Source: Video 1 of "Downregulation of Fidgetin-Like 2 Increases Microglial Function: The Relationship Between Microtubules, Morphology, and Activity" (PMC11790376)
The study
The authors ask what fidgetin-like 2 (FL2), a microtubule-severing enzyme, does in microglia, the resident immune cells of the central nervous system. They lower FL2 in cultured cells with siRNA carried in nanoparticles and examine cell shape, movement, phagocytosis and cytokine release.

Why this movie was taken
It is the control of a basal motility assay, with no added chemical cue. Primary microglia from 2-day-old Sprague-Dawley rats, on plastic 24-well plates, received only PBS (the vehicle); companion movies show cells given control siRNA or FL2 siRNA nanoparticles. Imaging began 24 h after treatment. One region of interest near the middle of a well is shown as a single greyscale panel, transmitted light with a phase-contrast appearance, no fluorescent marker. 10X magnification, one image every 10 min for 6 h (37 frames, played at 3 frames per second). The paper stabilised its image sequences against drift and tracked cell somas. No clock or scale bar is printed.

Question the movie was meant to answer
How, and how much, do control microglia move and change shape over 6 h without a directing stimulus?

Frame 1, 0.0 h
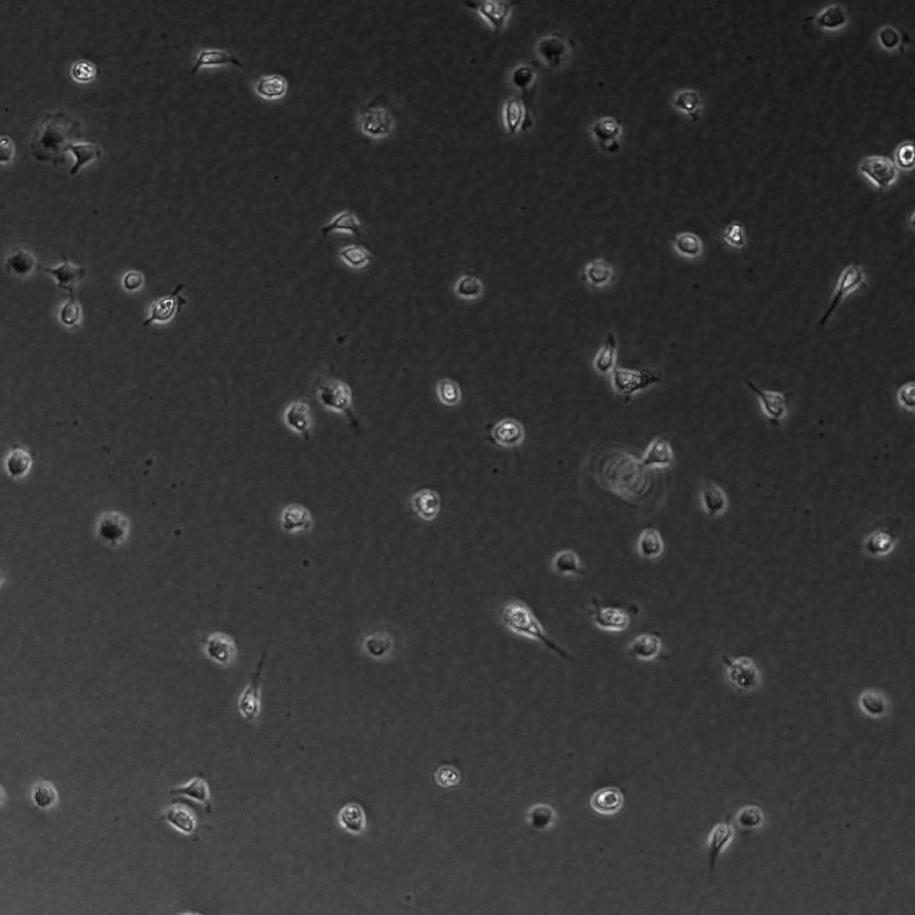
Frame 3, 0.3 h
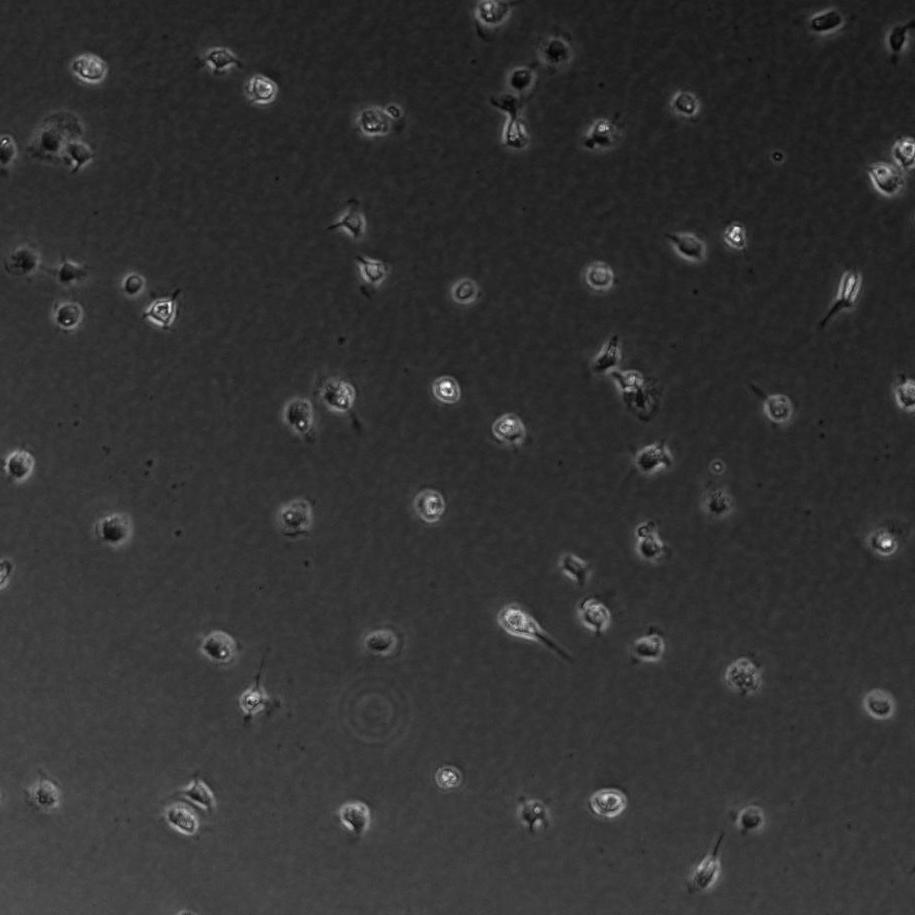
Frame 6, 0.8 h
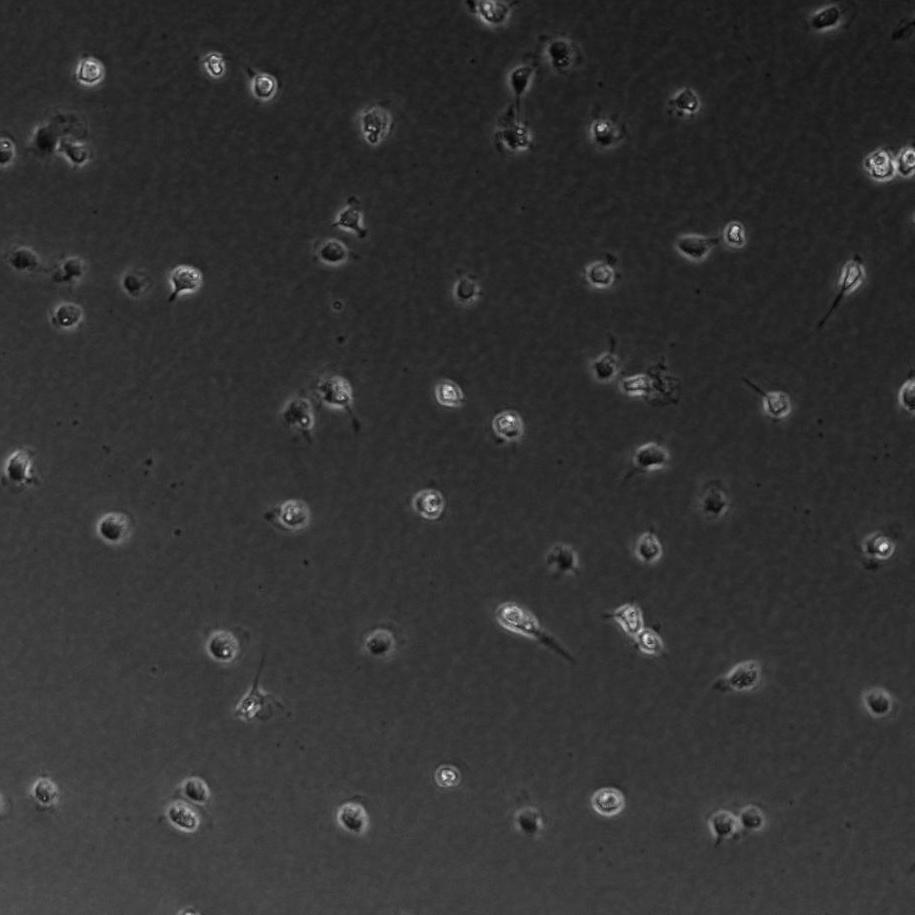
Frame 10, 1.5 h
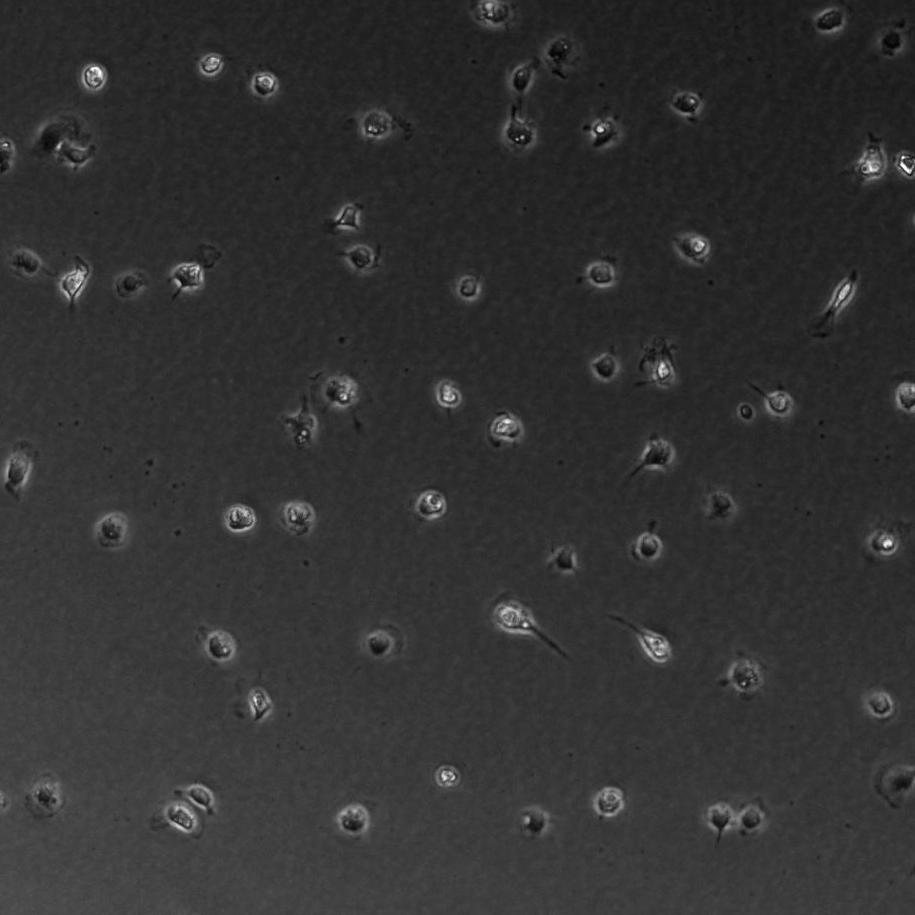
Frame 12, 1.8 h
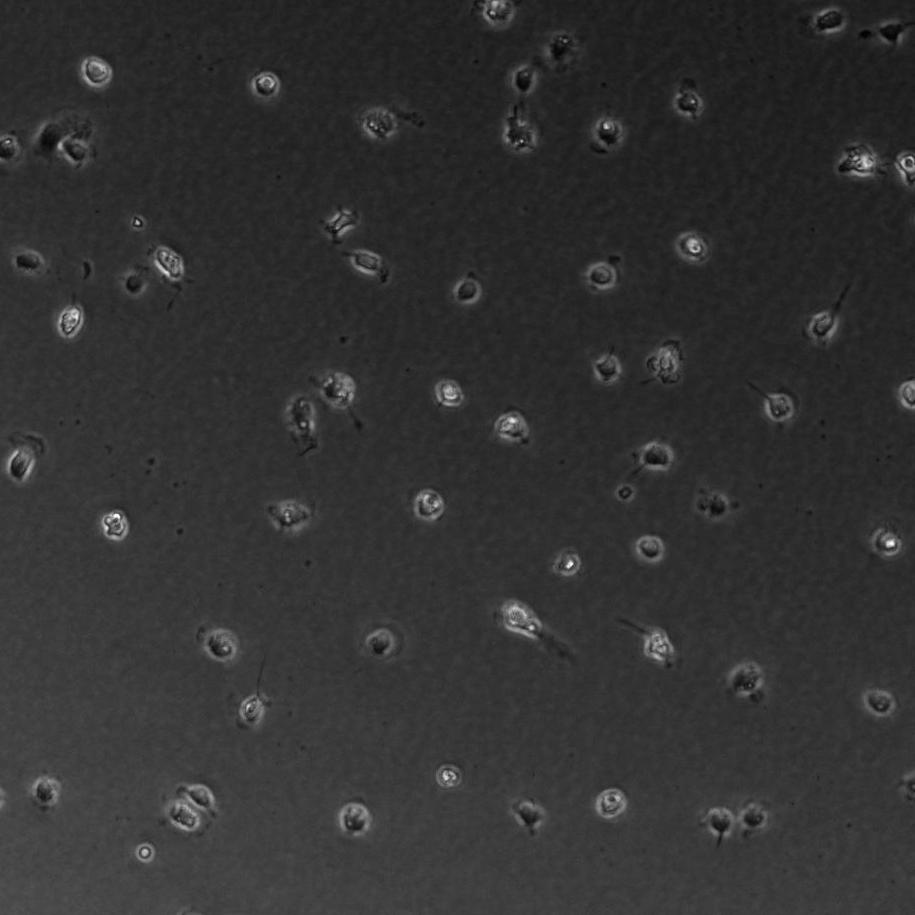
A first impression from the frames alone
One cell appears to shuttle between the same two sites at least four times. Seen: the soma sits lower at 0-0.7 h, moves up and away by 0.8 h, is back low at 3.2-3.5 h, up again at 3.7-4.7 h and low at 5.0-6.0 h. The sites are about a body length apart, and it dwells at each much longer than the 10 min steps take. The notes record single moves, not the repeated two-site pattern. Inference: two favoured adhesion spots, a retained tether or attraction to the neighbour could make motility bistable, so cells can look idle by net displacement while doing real work. The brief position at 1.8 h does not fit neatly, and my positions are read by eye.

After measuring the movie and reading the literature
A microglial cell shuttles between two spots
Over six hours one untreated microglial cell moved four times between the same two spots about one cell-width apart, usually with a thin process pointing to the spot it had left, so it ended where it began although it had kept moving.

What could not be tested comes first. The movies carry no adhesion marker and no cut or drug, so the mechanism below is inferred, and the test against random walks was run on one cell only.

That cell, at the left of the control movie, does commute. Its drift-corrected soma rests low, high, low, high and low again: four moves in six hours. The sites are 41 px apart, about 1.3 soma diameters, and visits return to within a few pixels. It travels about 342 px and ends less than 1 px from its start. Drift stays within 3.3 px. The awkward position at 1.8 h is a real third place, and three clusters fit slightly better than two.

The number of returns is ordinary: simulated confined walks match it at least half the time. What they rarely give is two such compact resting places (P at most 0.0004; 0.0026 for a persistent walk), although the cell was chosen by eye.

The pictures suggest how it moves. In 25 of 31 resting frames the darkest direction around the soma points to the other site, where a thin process lies. A dark spread sheet appears at the destination in 4 of 4 moves. It clearly precedes the soma in two; in the other two the soma is already moving. One such sheet led to nothing. I infer that a retained process marks the vacated site and can spread again there, so front and rear swap. Passive recoil and the cell's own footprints remain possible. Attraction to the dark neighbour is not supported.

Similar behaviour was seen by eye in 4 of 9 other candidates viewed: one isolated control cell with a single round trip (tail aligned in 35 of 36 frames), one control-siRNA cell (17 of 31) and two FL2-siRNA cells (13 of 24; 7 of 35, near chance). Those in the other movies are looser and do not end where they began. So tail guidance is not general, and no rate or treatment effect can be given.

The source paper mentions 'small movements back and forth' and Fig. 5A draws retraced tracks, but reads low directness as random movement. The nearest paper, PMC3423073, shows that rat microglia steer toward new lamellae. What is left as new is repeated return of one cell to two sites with a process kept toward the one it left: a modest new case of a known kind, which net displacement hides.

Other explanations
(1) Passive recoil of a stuck tail, about 0.15 alone. For: returns take one or two frames; frame 12 to 13 may be recoil; in 2 of 4 switches lamella and movement are not separable in time. Against: lamella clearly first in 2 of 4 switches (frames 22, 30), and long dwells at both ends.
(2) Substrate patches or the cell's own footprints, about 0.12 alone, perhaps contributing. For: returns within a few px; footprints draw MDCK cells back on printed tracks (PMC8257581). Against: a process usually spans toward the other site, so substrate memory is not required. Cannot be separated in phase contrast.
(3) Attraction to the neighbour, about 0.04. Against: it barely moves (SD 2 px) whichever site is occupied, and some shuttling cells are isolated. For: x-position correlation with the soma is -0.58, i.e. it leans toward this cell when that cell is low; my mask excluded the soma but halo bleed cannot be excluded.
(4) Ordinary confined or persistent walk, about 0.03. For: return count is ordinary. Against: compact sites, with post-hoc choice uncorrected.
(5) Drift or identity swap, below 0.01: drift at most 3.3 px, cell followed by eye in all 37 frames.

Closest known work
NEAREST: PMC3423073 (opened in passages). Rat microglia alternate between a migratory state with lamella and an immobile, often bipolar state, move toward the lamella, and change direction only after a new lamella forms. Same cells and steering rule. Left as new: repeated return of one cell to the same two sites, with a process kept toward the vacated one, over 6 h.
PMC8257581 (opened in passages): MDCK oscillation on printed lines from footprints; same return to visited ground, different cell, imposed pattern, footprint cause.
PMC12392504 (opened in passages): model of hopping or bistability between two printed adhesive islands; same two-site pattern, manufactured sites.
PMC6705860 (opened in passages): rat microglia zigzag runs and turns on minute scale; no shuttling in passages read.
PMC7265309 (opened in passages): dendritic cells need microtubules to retract competing protrusions; possible link only.
PMC3082564 (opened in passages): Levy flights of microglia in slices; no site return in passages read.
PMC11790376 (source, opened in passages): back-and-forth movement stated and plotted.

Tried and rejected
Return count as the test: rejected, ordinary in the nulls. Neighbour attraction: not supported, though its x-position correlates -0.58 with the soma. Drift: ruled out. Population screens: first screen's candidates at SiCon 300,770 and FL2-siRNA 724,435 were merged or swapped cells; second tracker still swapped cells at control 272,87 and 354,256. Its unverified pass counts were 6/45, 4/49 and 4/57 tracks, which include at least one swap and give no sign of a treatment effect; not used as rates. SiCon 149,544 wanders irregularly. Not run: nulls on the repeat cells, lamella timing in the repeat cells, a multiple-selection correction. Pixel size is not printed, so distances stay in pixels.

